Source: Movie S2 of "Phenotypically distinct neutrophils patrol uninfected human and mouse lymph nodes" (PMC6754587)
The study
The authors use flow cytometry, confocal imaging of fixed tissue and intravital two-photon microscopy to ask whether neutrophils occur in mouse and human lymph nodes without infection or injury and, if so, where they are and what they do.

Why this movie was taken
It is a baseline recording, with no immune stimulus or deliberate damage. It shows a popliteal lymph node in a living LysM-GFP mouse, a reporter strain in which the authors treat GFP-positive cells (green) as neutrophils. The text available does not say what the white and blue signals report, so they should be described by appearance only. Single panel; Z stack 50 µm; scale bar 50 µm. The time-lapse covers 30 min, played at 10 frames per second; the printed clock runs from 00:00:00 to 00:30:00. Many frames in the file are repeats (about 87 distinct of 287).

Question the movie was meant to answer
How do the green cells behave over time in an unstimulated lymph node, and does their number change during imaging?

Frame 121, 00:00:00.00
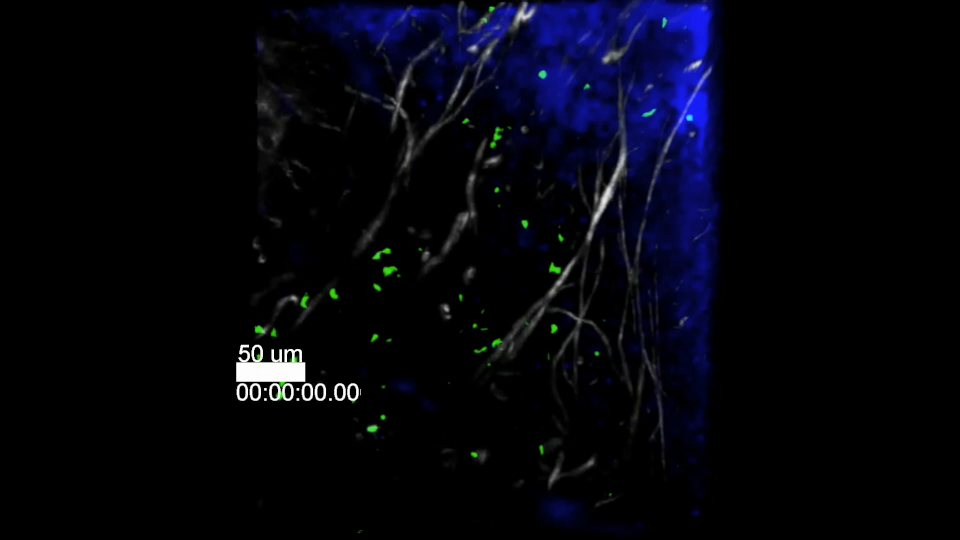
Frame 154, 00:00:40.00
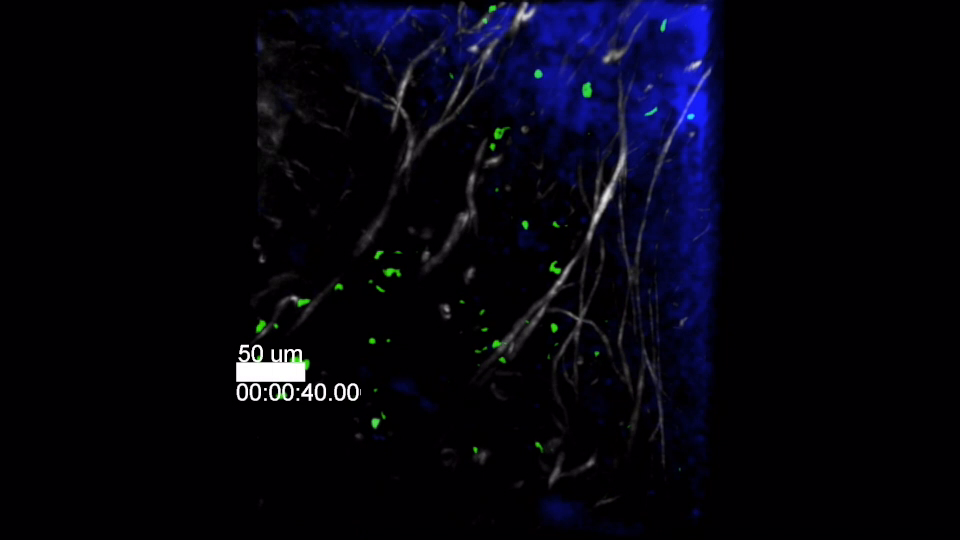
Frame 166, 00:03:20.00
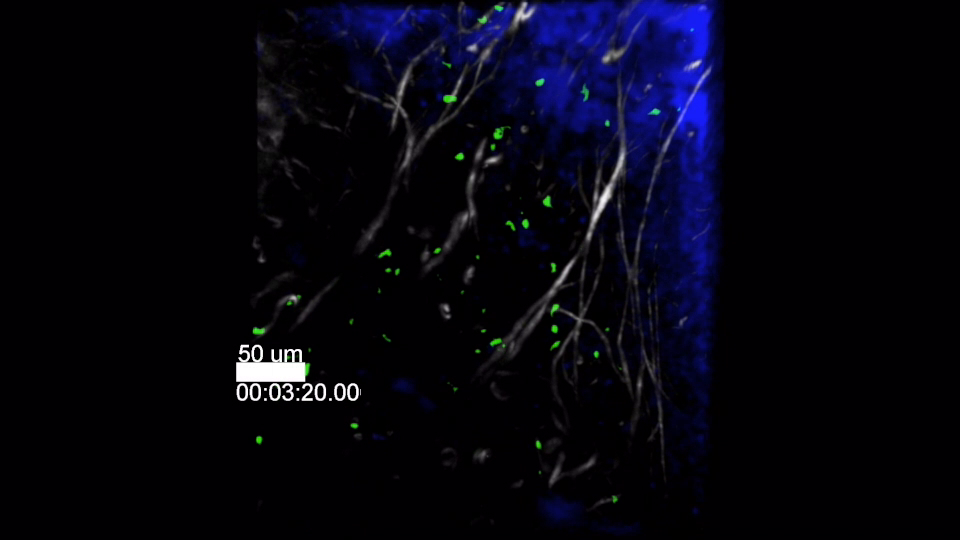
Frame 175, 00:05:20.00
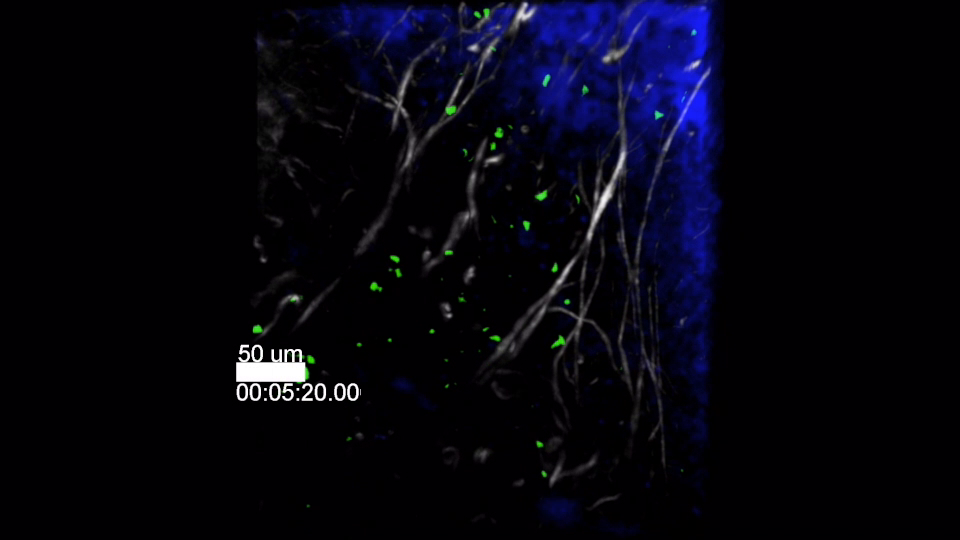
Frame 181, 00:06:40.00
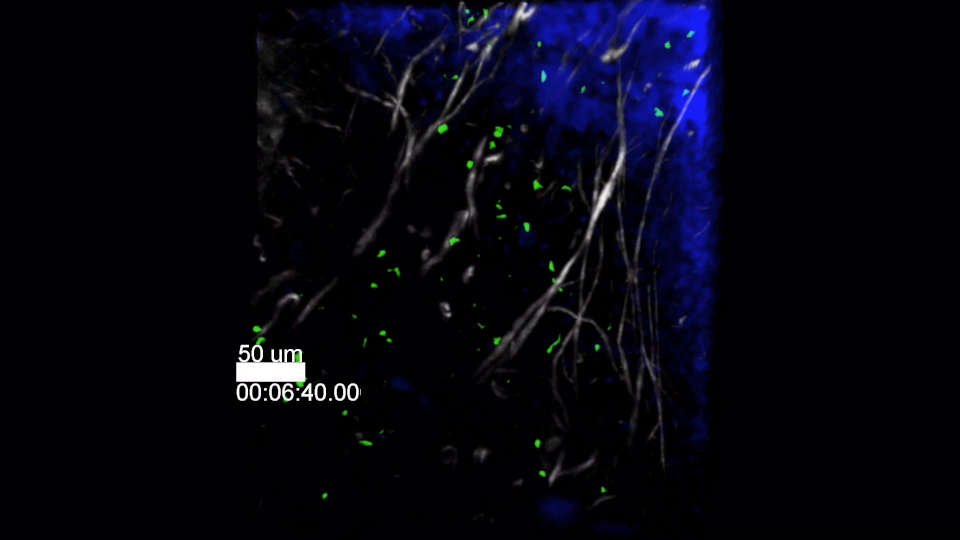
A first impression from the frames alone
The central parked cell sits beside, then over, a small discrete Qtracker patch and becomes rounder and more fixed. Seen: a small isolated tracer patch lies just beneath this body at the start. The body is elongated and shifts a few micrometres early on (for example near 02:40), but from about 10:00 it is mostly compact and stays within a few micrometres, overlapping the patch with tracer visible around it by about 16:00. The notes call it parked but do not link it to tracer. Inference: it could be a cell adhering at a small vessel in cross-section, or a phagocyte holding leaked tracer; projection overlap is also possible.

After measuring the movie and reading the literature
One immune cell settles beside a blood-tracer patch
In a resting mouse lymph node, one fluorescent white blood cell shifts about 7 micrometres onto the edge of a small patch of blood tracer and stays there for at least 17 minutes, but the flattened image cannot show whether the two really touch, and its rounding is too weak to count as more than a chance change of shape.

What cannot be tested comes first: this movie is a projection of a 50 um stack, so it cannot show whether the cell and the tracer patch are at one depth. The tests that could be run leave chance open.

The first reader described one GFP cell beside, then over, a small tracer patch, becoming rounder and more fixed. The place and the long stay are real. Blue is Qtracker, given into the blood, and white is collagen. After removal of repeated frames and drift, the cell can be followed through all 46 time points. It reaches onto the patch at 02:40, withdraws, returns, and covers its upper part almost completely from about 12:40 to the end, having moved about 6.6 um. Its median step falls from 1.4 to 0.5 um per 40 s, against the paper's mean speed of 5.8 um/min.

The shape claim is weaker. The cell is still elongated at 10:00-11:20. A test that keeps the order of frames gives p = 0.33 for rounding at 10 min, 0.065 at a later split chosen afterwards, and 0.11 for slowing. The four other parked cells do not round up, so a field-wide rendering trend is unlikely, but one cell cannot establish rounding.

I favour, at about 45%, a neutrophil pausing at a small vessel cut across. Movie S5 shows a cell staying about eight minutes on a plainly tubular vessel, though that one starts round and elongates before it leaves. Against this, only 1 of 6 long-dwell sites lies on a large patch, 1 of 7 large patches is occupied throughout, and shifted patch maps give at least one such match 18% of the time. Without this cell, green cells are not associated with specks beyond the shifted range. Chance overlap therefore stays at about 35%.

A phagocyte holding tracer is less likely. The patch precedes the overlap and blue in the cell does not rise. The patch loses about 63% of its signal, but most unrelated patches fade too.

The paper uses this movie for crawling speed and reports neutrophils in and leaving HEVs elsewhere. It does not mention this cell. An 'arrested' class of node neutrophils and HEV hotspots are known after vaccination (PMC6881817). This is one modest example of a known behaviour, seen once, with cause and contact untested.

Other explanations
Projection overlap, about 35%. For: 50 um stack flattened; chance 0.18 for one match among 6 sites, before allowing that the striking case was picked; with this cell removed, 9.0% of GFP pixels lie near specks, inside the shifted-null range of 0.1-13.1%; 5 of 6 parked sites are off large patches. Against: repeated excursions to the patch, then settling.
LysM-GFP phagocyte holding leaked tracer, or touching a tracer-laden macrophage, about 15%. For: blue specks nearby; GFP-intermediate LysM cells include macrophages. Against: the patch is larger than the green body and precedes the overlap; blue in the cell does not rise; fading is shared by unrelated patches.
Imaging effect only (drift, axial shift, surface rendering), about 5%. For: field-wide fading of small patches; shape change not significant. Against: 6.5 um displacement remains after registration.

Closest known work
PMC6754587 (source, opened): nearest. Neutrophils in and leaving HEVs in unstimulated popliteal node, same tracer. Left as new: one individual long stay over a small patch, which the text does not mention.
PMC6881817 (opened, passages read): LysM-GFP neutrophils in popliteal node with a defined 'arrested' class and HEV-wall hotspots after vaccination; at homeostasis mostly flowing. Same behaviour class, different condition; no patch-linked stay in the passages read.
PMC9715433 (opened, passages read): T and B cells dwell about 21 and 30 min in HEV perivascular channels; similar duration, but lymphocytes that crawl rather than stay at one point.
PMC4785224 (not opened; abstract from search): neutrophils crossing omental HEVs in inflammation.

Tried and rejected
Rounding as a real change: not beyond circular shifts at 10 min (p = 0.33), borderline at a chosen 13.3 min (p = 0.065). Slowing: p = 0.11. Comparison cells: the four other parked cells do not become rounder (aspect ratio rises in each; one is only found in 25 of 46 frames; the left cell was lost by my first routine and recovered with a fixed window). Drift: removed, movement remains. Repeated frames removed. Threshold 40 and 70 agree. Tracer uptake: no rise. Tracer clearance by the cell: fading is shared elsewhere. General association of cells with specks: not shown. Chance of one parked site on a large patch: 0.18. Not possible: single z planes, endothelial or macrophage label.

